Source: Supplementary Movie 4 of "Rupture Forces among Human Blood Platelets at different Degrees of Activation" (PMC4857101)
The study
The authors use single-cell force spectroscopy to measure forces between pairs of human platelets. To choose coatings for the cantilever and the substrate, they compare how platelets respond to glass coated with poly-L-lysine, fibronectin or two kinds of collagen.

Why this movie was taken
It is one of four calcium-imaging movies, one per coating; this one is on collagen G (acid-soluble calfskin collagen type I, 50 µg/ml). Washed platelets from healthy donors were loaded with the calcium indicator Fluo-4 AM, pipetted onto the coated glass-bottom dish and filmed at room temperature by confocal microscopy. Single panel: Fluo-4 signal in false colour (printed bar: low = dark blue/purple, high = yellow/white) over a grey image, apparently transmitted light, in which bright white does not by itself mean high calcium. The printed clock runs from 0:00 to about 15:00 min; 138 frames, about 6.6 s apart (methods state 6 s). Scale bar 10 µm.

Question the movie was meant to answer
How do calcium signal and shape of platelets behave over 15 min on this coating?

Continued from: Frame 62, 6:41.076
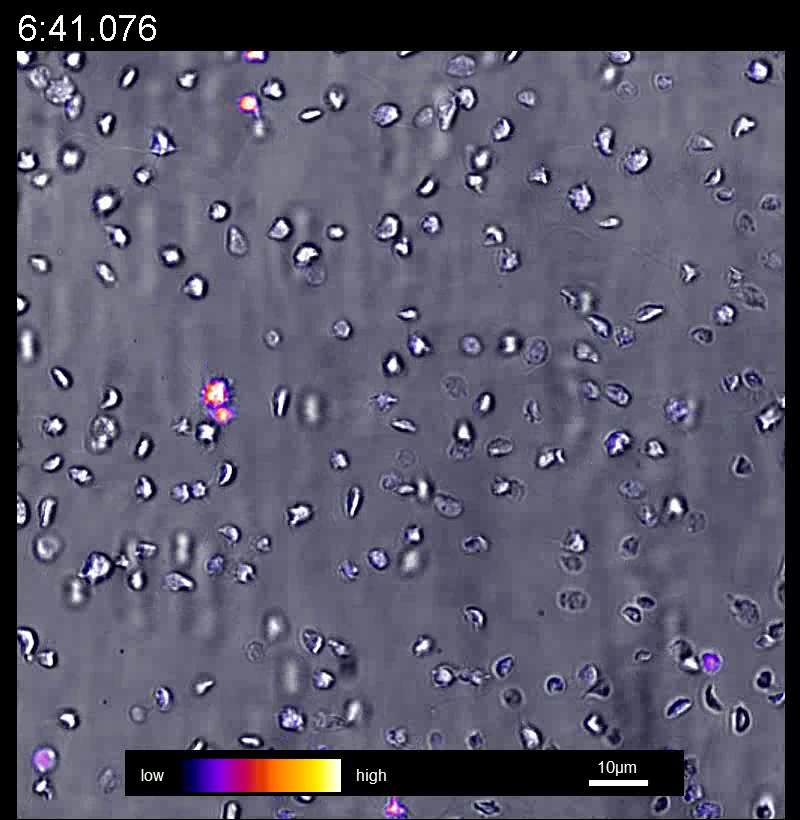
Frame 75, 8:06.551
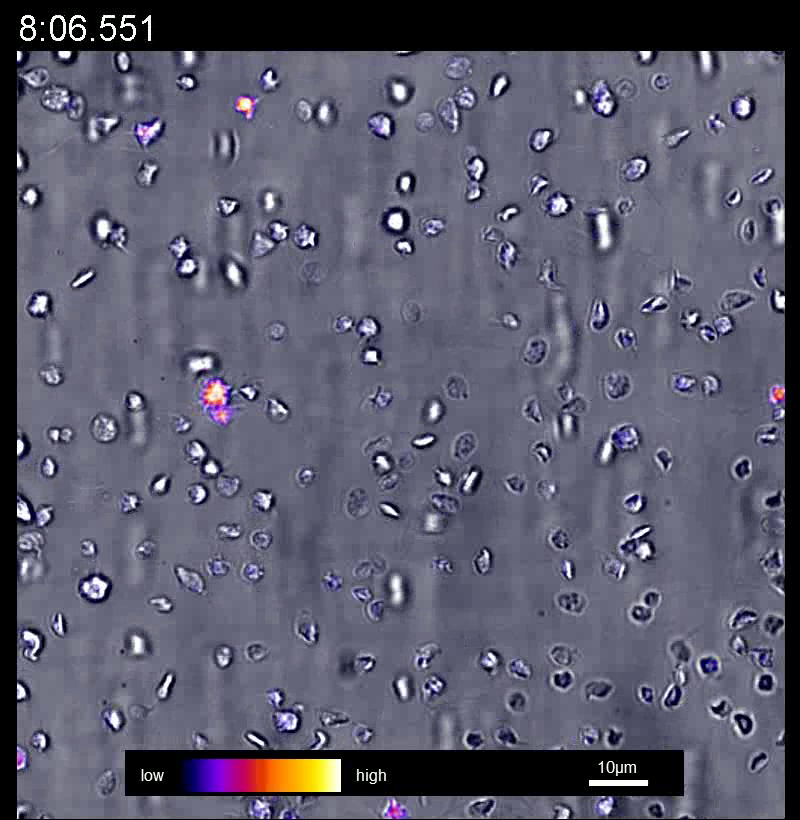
Calcium transients and filopodia now occur in the same platelets, but each cell runs its own time course and order. At upper left, a platelet already pushes out a short projection at low Fluo-4 signal by 6:47–6:54, reaches the magenta range at 7:00–7:07, eases to purple by 7:27 and is nearly low by 7:40. More spikes appear as the signal falls, and one long filopodium remains at 8:06. Actin protrusion therefore began before the visible rise, and calcium probably reinforced it.

The star-shaped platelet near the top left is also long angular at little more than low signal, then rises from about 7:27 to purple-magenta with brighter spots. In both, filopodia may have brought more collagen receptors into contact.

At the right edge, another platelet turns magenta-purple at 6:54, sinks, then flares red to orange repeatedly from 7:33, as if its store were refilling between releases. In the pair, the spiky cell fluctuates around a yellow-orange core while the first responder fades toward purple-magenta, so contact does not lock their calcium together. The lower-right responder returned to near low by 6:54. Several low-signal neighbours also turn angular, yet none clearly spreads into a sheet.

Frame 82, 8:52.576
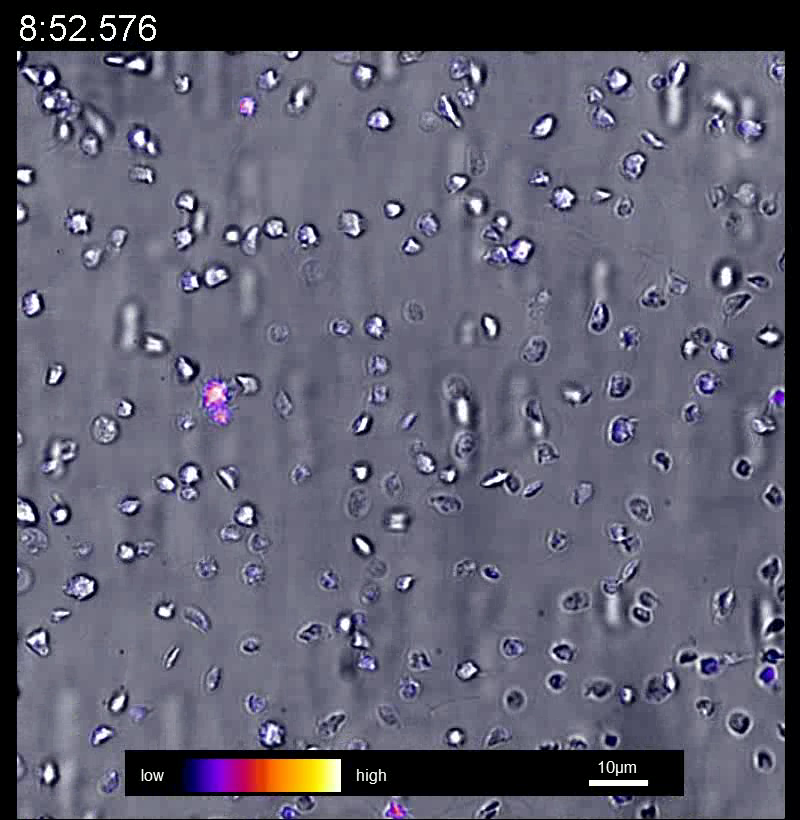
Calcium signalling stays confined to a few platelets, which clear or renew their rises on separate schedules. One at the right edge falls from orange-red Fluo-4 signal to purple-magenta by 8:19, returns to red-orange at 8:32, then drops to purple by 8:39. This looks like a repeated transient, probably IP3-driven release alternating with SERCA refilling the store. The small responder near the top left instead fades gradually to magenta-purple while remaining compact, so pumps are probably overtaking release and entry.

In the pair, the spiky cell fluctuates, still orange-yellow at 8:46 but mostly magenta with brighter spots by 8:52; its partner stays purple-magenta. I can no longer securely follow the star-shaped platelet near the top left once other cells crowd in.

Right of the top-centre, a platelet settles into focus against a granular neighbour, yet both remain low, so contact alone does not trigger signalling here. A spiky platelet just above them also holds its place at low calcium. No broad spreading is evident.

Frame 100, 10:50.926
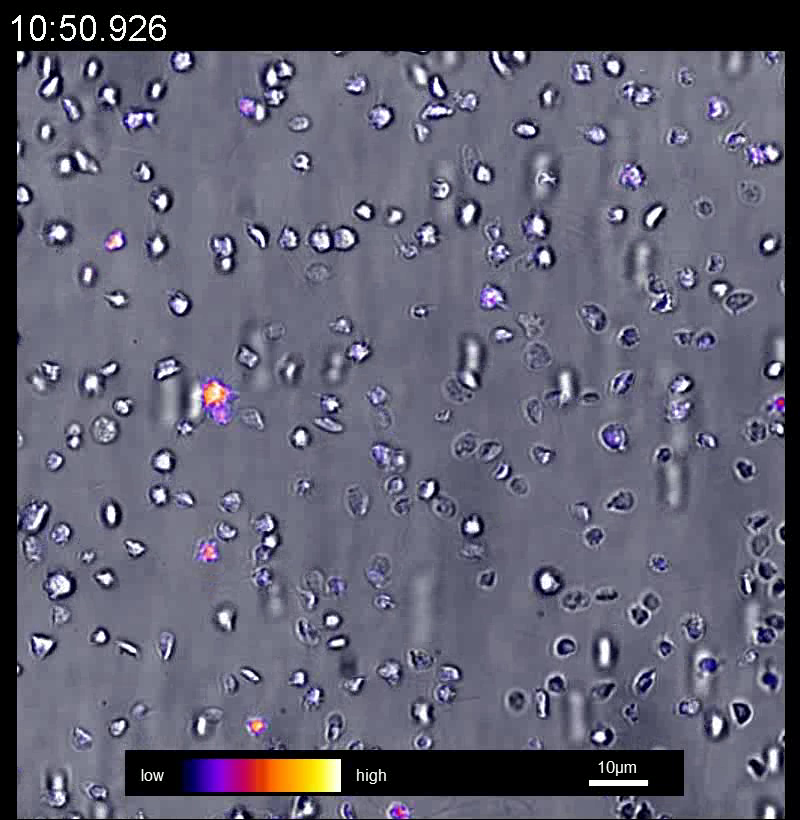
Calcium signalling is recruiting more platelets, some alone and some beside an active neighbour. An upper-left cell is raised from 8:59, dips at 9:12, and from 9:18 stays magenta with a hot core through 10:50 without leaving its place. A platelet about 8 µm away flares orange at 9:38 for one interval, and others within about 10 µm turn purple at 9:45 and 9:51. That local succession fits ADP or thromboxane spreading a few micrometres. Well-separated starts, including spiky or compact responders at lower left by 10:31 and 10:37 and an upper-right platelet magenta at 10:37 and nearly low by 10:50, fit independent threshold crossings.

Time courses differ. Right of centre, a magenta spot at one end of a granular oval at 9:12 is gone by 9:32, perhaps localised release. The small responder near the top left, which I thought was clearing, flares to orange at 9:12, dims by 9:51, then partly recovers, suggesting refilled stores. The pair's spiky cell keeps a fluctuating hot core while its partner stays purple-magenta.

Right of the top-centre, what is probably the platelet I called low beside its neighbour rises to purple by 10:11 and is clearly spiky by 10:31, consistent with calcium-assisted filopodia. Most cells remain low and unspread.

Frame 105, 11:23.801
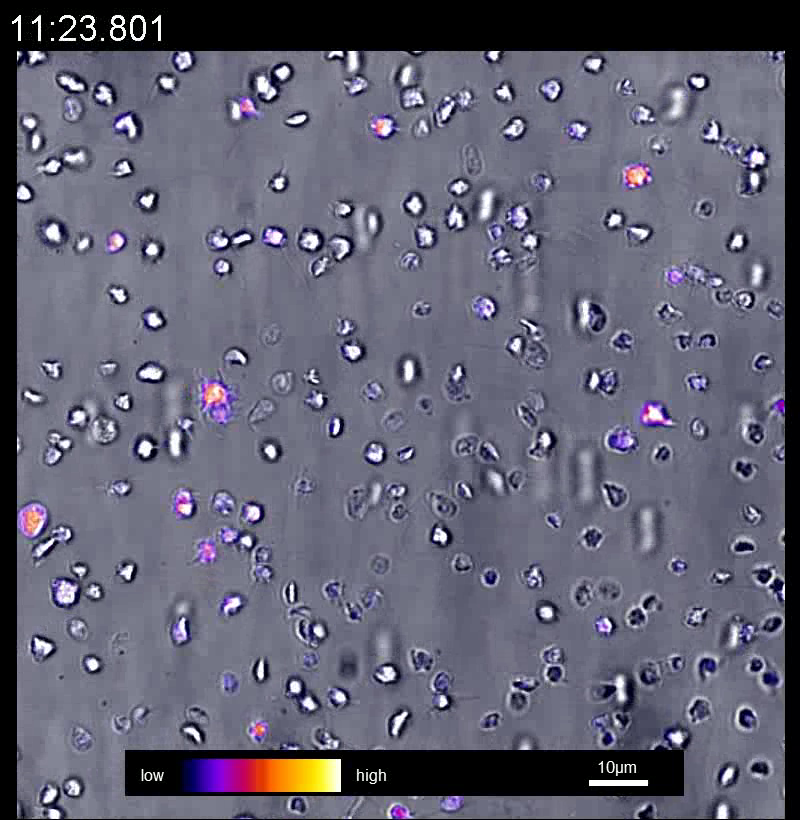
Calcium recruitment is speeding up: within 33 s, responses begin at several well-separated sites and join those already active. A spiky platelet at upper right, which had flared once at 10:37, climbs again from purple to magenta Fluo-4 signal by 10:57 and orange-yellow by 11:10, then holds near orange while anchored. Most of its knobs appeared as the first transient decayed, so calcium may have helped to build them; they could then gather more GPVI contacts and sustain release and entry.

Others respond faster. In the upper-left row, one cell is magenta at 11:04 and fades to purple by 11:23; below the left-hand pair, another is bright only at 11:10, suggesting brief release and quick pump clearance. A broad platelet at the left edge jumps from low to orange by 11:23, too recent to classify.

The scattered order again argues against a wave, although bulk ADP or thromboxane accumulation could explain the faster pace. The pair's spiky cell keeps its hot core, yet most neighbours remain low.

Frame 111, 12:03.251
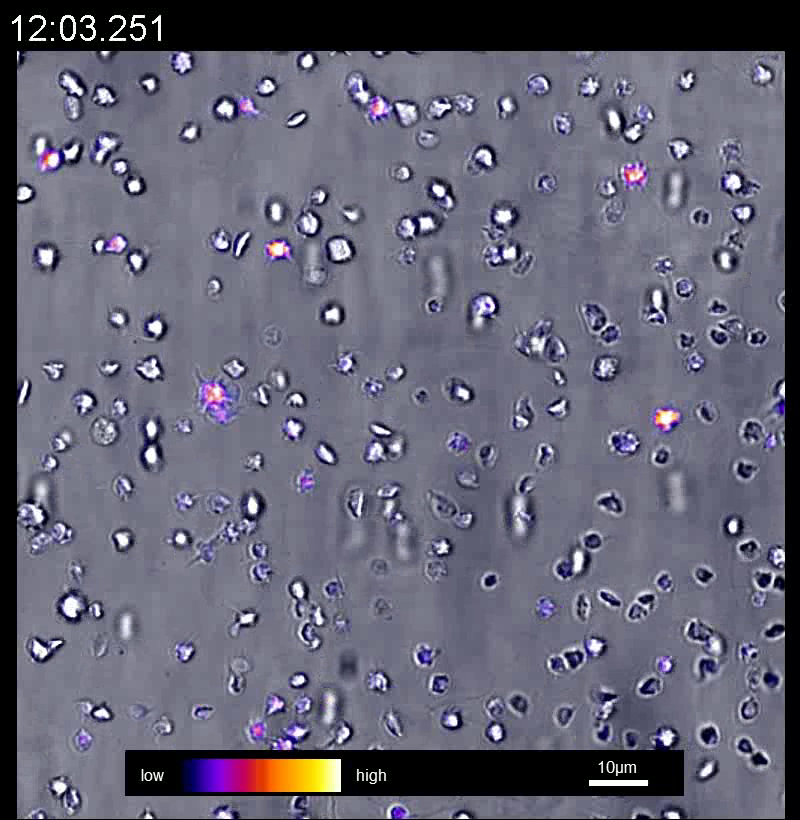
Calcium signalling is now recurring in anchored cells, which suggests that their stores refill while collagen or soluble agonists keep driving release. The spiky platelet at upper right, which I described as holding a plateau, falls from orange to purple by 11:43, then recovers to magenta-orange from 11:50. Below it, a triangular platelet drops from magenta-orange to purple by 11:30, becomes lobed, then jumps to orange-yellow at 11:50 and stays high. A platelet at lower left brightens at 11:43 during both dips, so a focus shift is an unlikely cause. The upper-left row's responder, probably the one I called brief, climbs again from purple to orange-yellow and looks star-shaped by 12:03.

Brief rises continue too: the broad left-edge platelet is nearly low by 11:30, while one right of centre flares only at 11:50 and is purple afterwards. These probably reflect store release without sustained entry. The pair's spiky cell keeps a hot core and long filopodia, but no responder forms a broad sheet.

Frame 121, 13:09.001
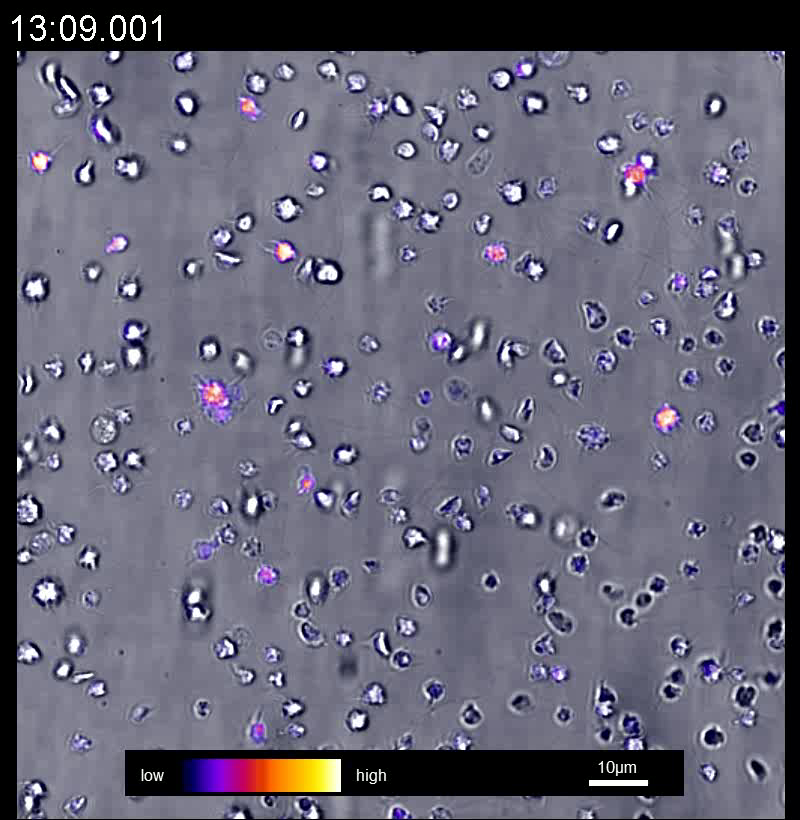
Activated platelets are now cycling through calcium release, clearance and renewed release, while filopodia outlast the calcium. Near the centre, a small round platelet and its larger neighbour touch at about 12:23, part, and both rise together at 12:49. The small one is low and visibly spiky by 13:09, while a cell that is probably its neighbour stays purple-magenta. Their shared onset suggests local ADP, thromboxane or the earlier contact, though coincidence remains possible.

Right of centre, a broad platelet peaks near 12:22–12:36, then returns almost to low yet keeps its spikes. It creeps about 5 µm meanwhile, so filopodia do not guarantee firm anchorage.

Other cells sustain or renew their rise. The formerly triangular platelet stays orange-yellow and rounds up, probably through continued entry plus actomyosin contraction. At the upper-left edge, a platelet that lit at 12:03 draws in a long process and rounds up by 12:16, dims by 12:22 and is orange-yellow again by 12:29, which also fits contraction during high calcium. Two low-calcium platelets now abut the upper-right spiky responder, perhaps captured through activated αIIbβ3, though passing contact could look the same.

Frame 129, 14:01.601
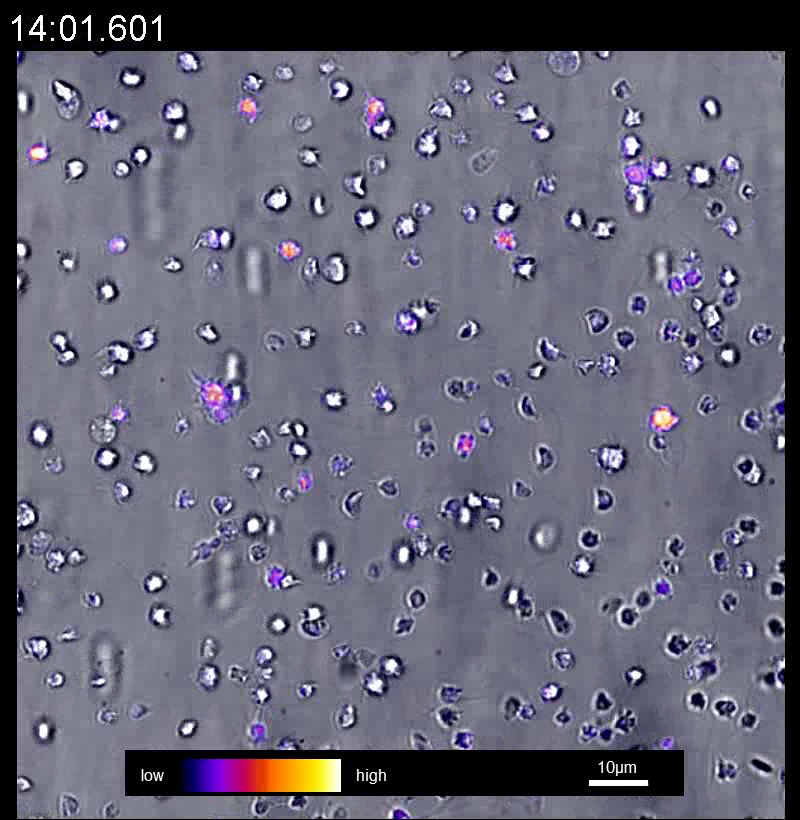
Activated platelets are beginning to touch and hold others, so calcium signalling and small contacts now overlap. The upper-right spiky responder keeps a low-calcium partner below it throughout, which could be capture through activated αIIbβ3. The cell above it separates by 13:28, so that contact was looser. The responder fades from orange to purple-magenta by 13:41. A spiky platelet approaching it flares orange-yellow at 13:48, touches it by 13:55 and clears by 14:01, in a cluster of about four cells; adhesion may outlast the peak calcium.

At right, one platelet turns magenta by 13:15 and its neighbour is raised by 13:28. The neighbour peaks at orange-red at 13:35, then both subside to purple, while a third just above them flares at 13:48. That succession fits local ADP, thromboxane or contact signalling, though collagen could act on each separately.

Store refilling still seems effective: the spiky cell right of the top-centre fades nearly to low by 13:35, then returns to red-orange within one interval. The rounded, formerly triangular platelet instead stays orange-yellow, favouring continued calcium entry. Most platelets remain low, and none spreads into a broad sheet.

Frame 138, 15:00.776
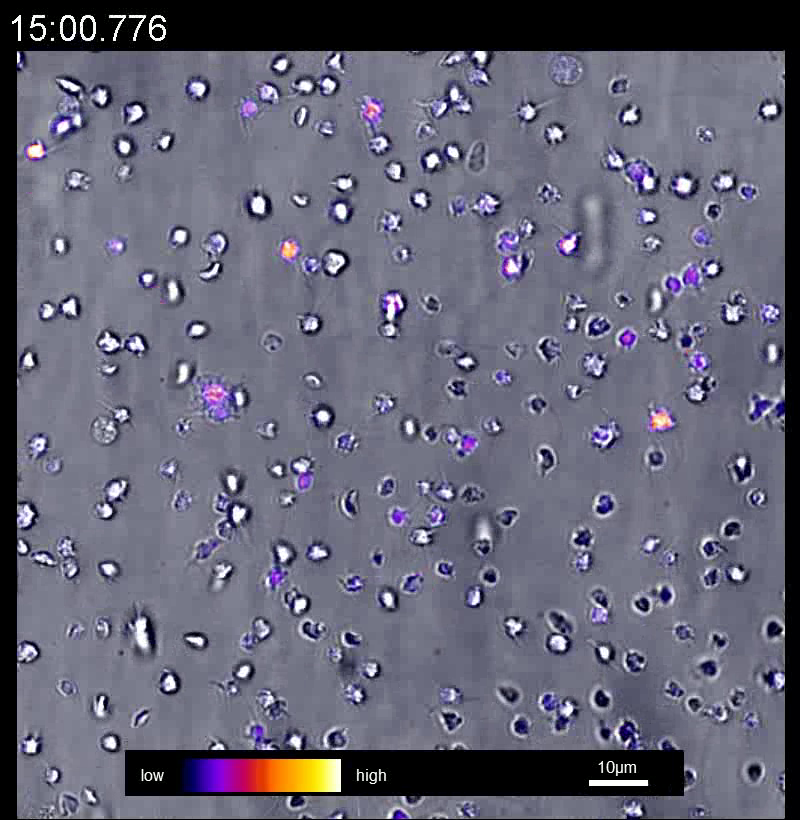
Calcium signalling ends the movie scattered and unsynchronised, though neighbouring platelets often respond in succession. The spiky cell right of the top-centre clears gradually from orange-red to purple-range Fluo-4 signal by 14:54. The cell above it flares orange-red at 14:34 and is already fading at 14:41, a small platelet beside that one rises in the same frame, and the one below brightens only at 15:00, touching it. Local ADP, thromboxane or contact could pass activation along, though collagen could trigger each separately.

Of two platelets farther right that are orange at 14:54, one had lit at 14:47 and the other lasts a single interval; both are purple or purple-magenta at 15:00, probably store release cleared by pumps. The formerly triangular platelet stays orange-yellow, again favouring sustained entry. The left-hand pair's spiky cell dips to purple by 14:14, then regains a magenta-red core while keeping its filopodia.

The upper-right cluster loosens and exchanges partners while its responder dims, so any αIIbβ3 capture there was not stable.

After 15 min, most platelets remain low and none forms a broad sheet: this coating has produced asynchronous calcium transients and filopodia, with full spreading not seen.

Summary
Platelets adhere to collagen, probably through α2β1, and from other work GPVI signalling through PLCγ2 and IP3 releases stored calcium and opens calcium entry. Here, adhesion came first and was weak: until about 2:00 most platelets rocked, flipped or slid with low Fluo-4 signal. One drifting round cell was already raised at 0:00. The first clear transient began at 2:05. Its spiky neighbour joined at 3:30, and the pair remained active, unevenly, to the end, gaining only a narrow spiky fringe. From about 6:20 scattered platelets responded, more of them after 11:00. Some spiked once, others cycled or stayed raised, as expected if release, store refilling and entry balance differently in each cell. No wave crossed the field, although neighbours sometimes rose in succession from 9:38 onward, perhaps through ADP, thromboxane or contact. Meanwhile, the mostly elongated or disc-shaped population became more compact, and many cells grew filopodia. By 15:00 some formed loose contacts, none a broad sheet.

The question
The movie answers most of it. On collagen G, calcium stays low in most platelets at any moment: about 1–2% of in-focus cells are raised until 8:06 and about 7% after 11:20. Responses are delayed, asynchronous and increasingly common, as 1:32, 5:48, 11:23 and 15:00 show. Shape moves towards compact, spiky forms without full spreading, and filopodia can appear before, during or after a visible calcium rise (6:41–8:06). Early broadening was often tilting. At the same display threshold, the study's companion movies end with roughly 20% of platelets raised on fibronectin, 40% on fibrous Horm collagen and 90% on poly-L-lysine, so collagen G is the weakest trigger of the four, with one field per coating. Several limits remain: focus drifts until 5:48 and then steps back, cells drift and keep arriving, some identities are lost, sampling every 6.6 s can miss short spikes, and Fluo-4 is not calibrated. The movie alone cannot separate collagen signalling from soluble agonists.

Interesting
1. Many platelets become compact or spiky without a visible calcium rise. G13–RhoA signalling from released thromboxane could drive this, since weak thromboxane-receptor agonists cause shape change without secretion or aggregation (PMC6169403). I am fairly confident of the shape change but unsure of the cause: settling, the focus step and missed spikes could contribute. Faster imaging with BAPTA loading or ROCK inhibition would test it.

2. Recruitment accelerates after about 11:00. The raised fraction roughly trebles from 8:06 while in-focus cells increase by only about a sixth, so crowding alone is a poor explanation. New responses within 15 µm and 20 s of each other are about twice as common as when their times are shuffled (15 pairs against 7), which supports a weak local relay by secreted agonists, though neighbours may also share better collagen. Apyrase plus aspirin, gentle flow and lower cell density would test this.

3. High calcium does not ensure anchorage: the round platelet stayed raised for about eight minutes, until it reached the left edge, while drifting without spreading. Its dimmer spell before 5:48 may be partly optical. It may be a damaged or procoagulant cell. I am confident of the behaviour, but it is one cell. Annexin V, a membrane-integrity dye and a mitochondrial-potential probe would help distinguish these.

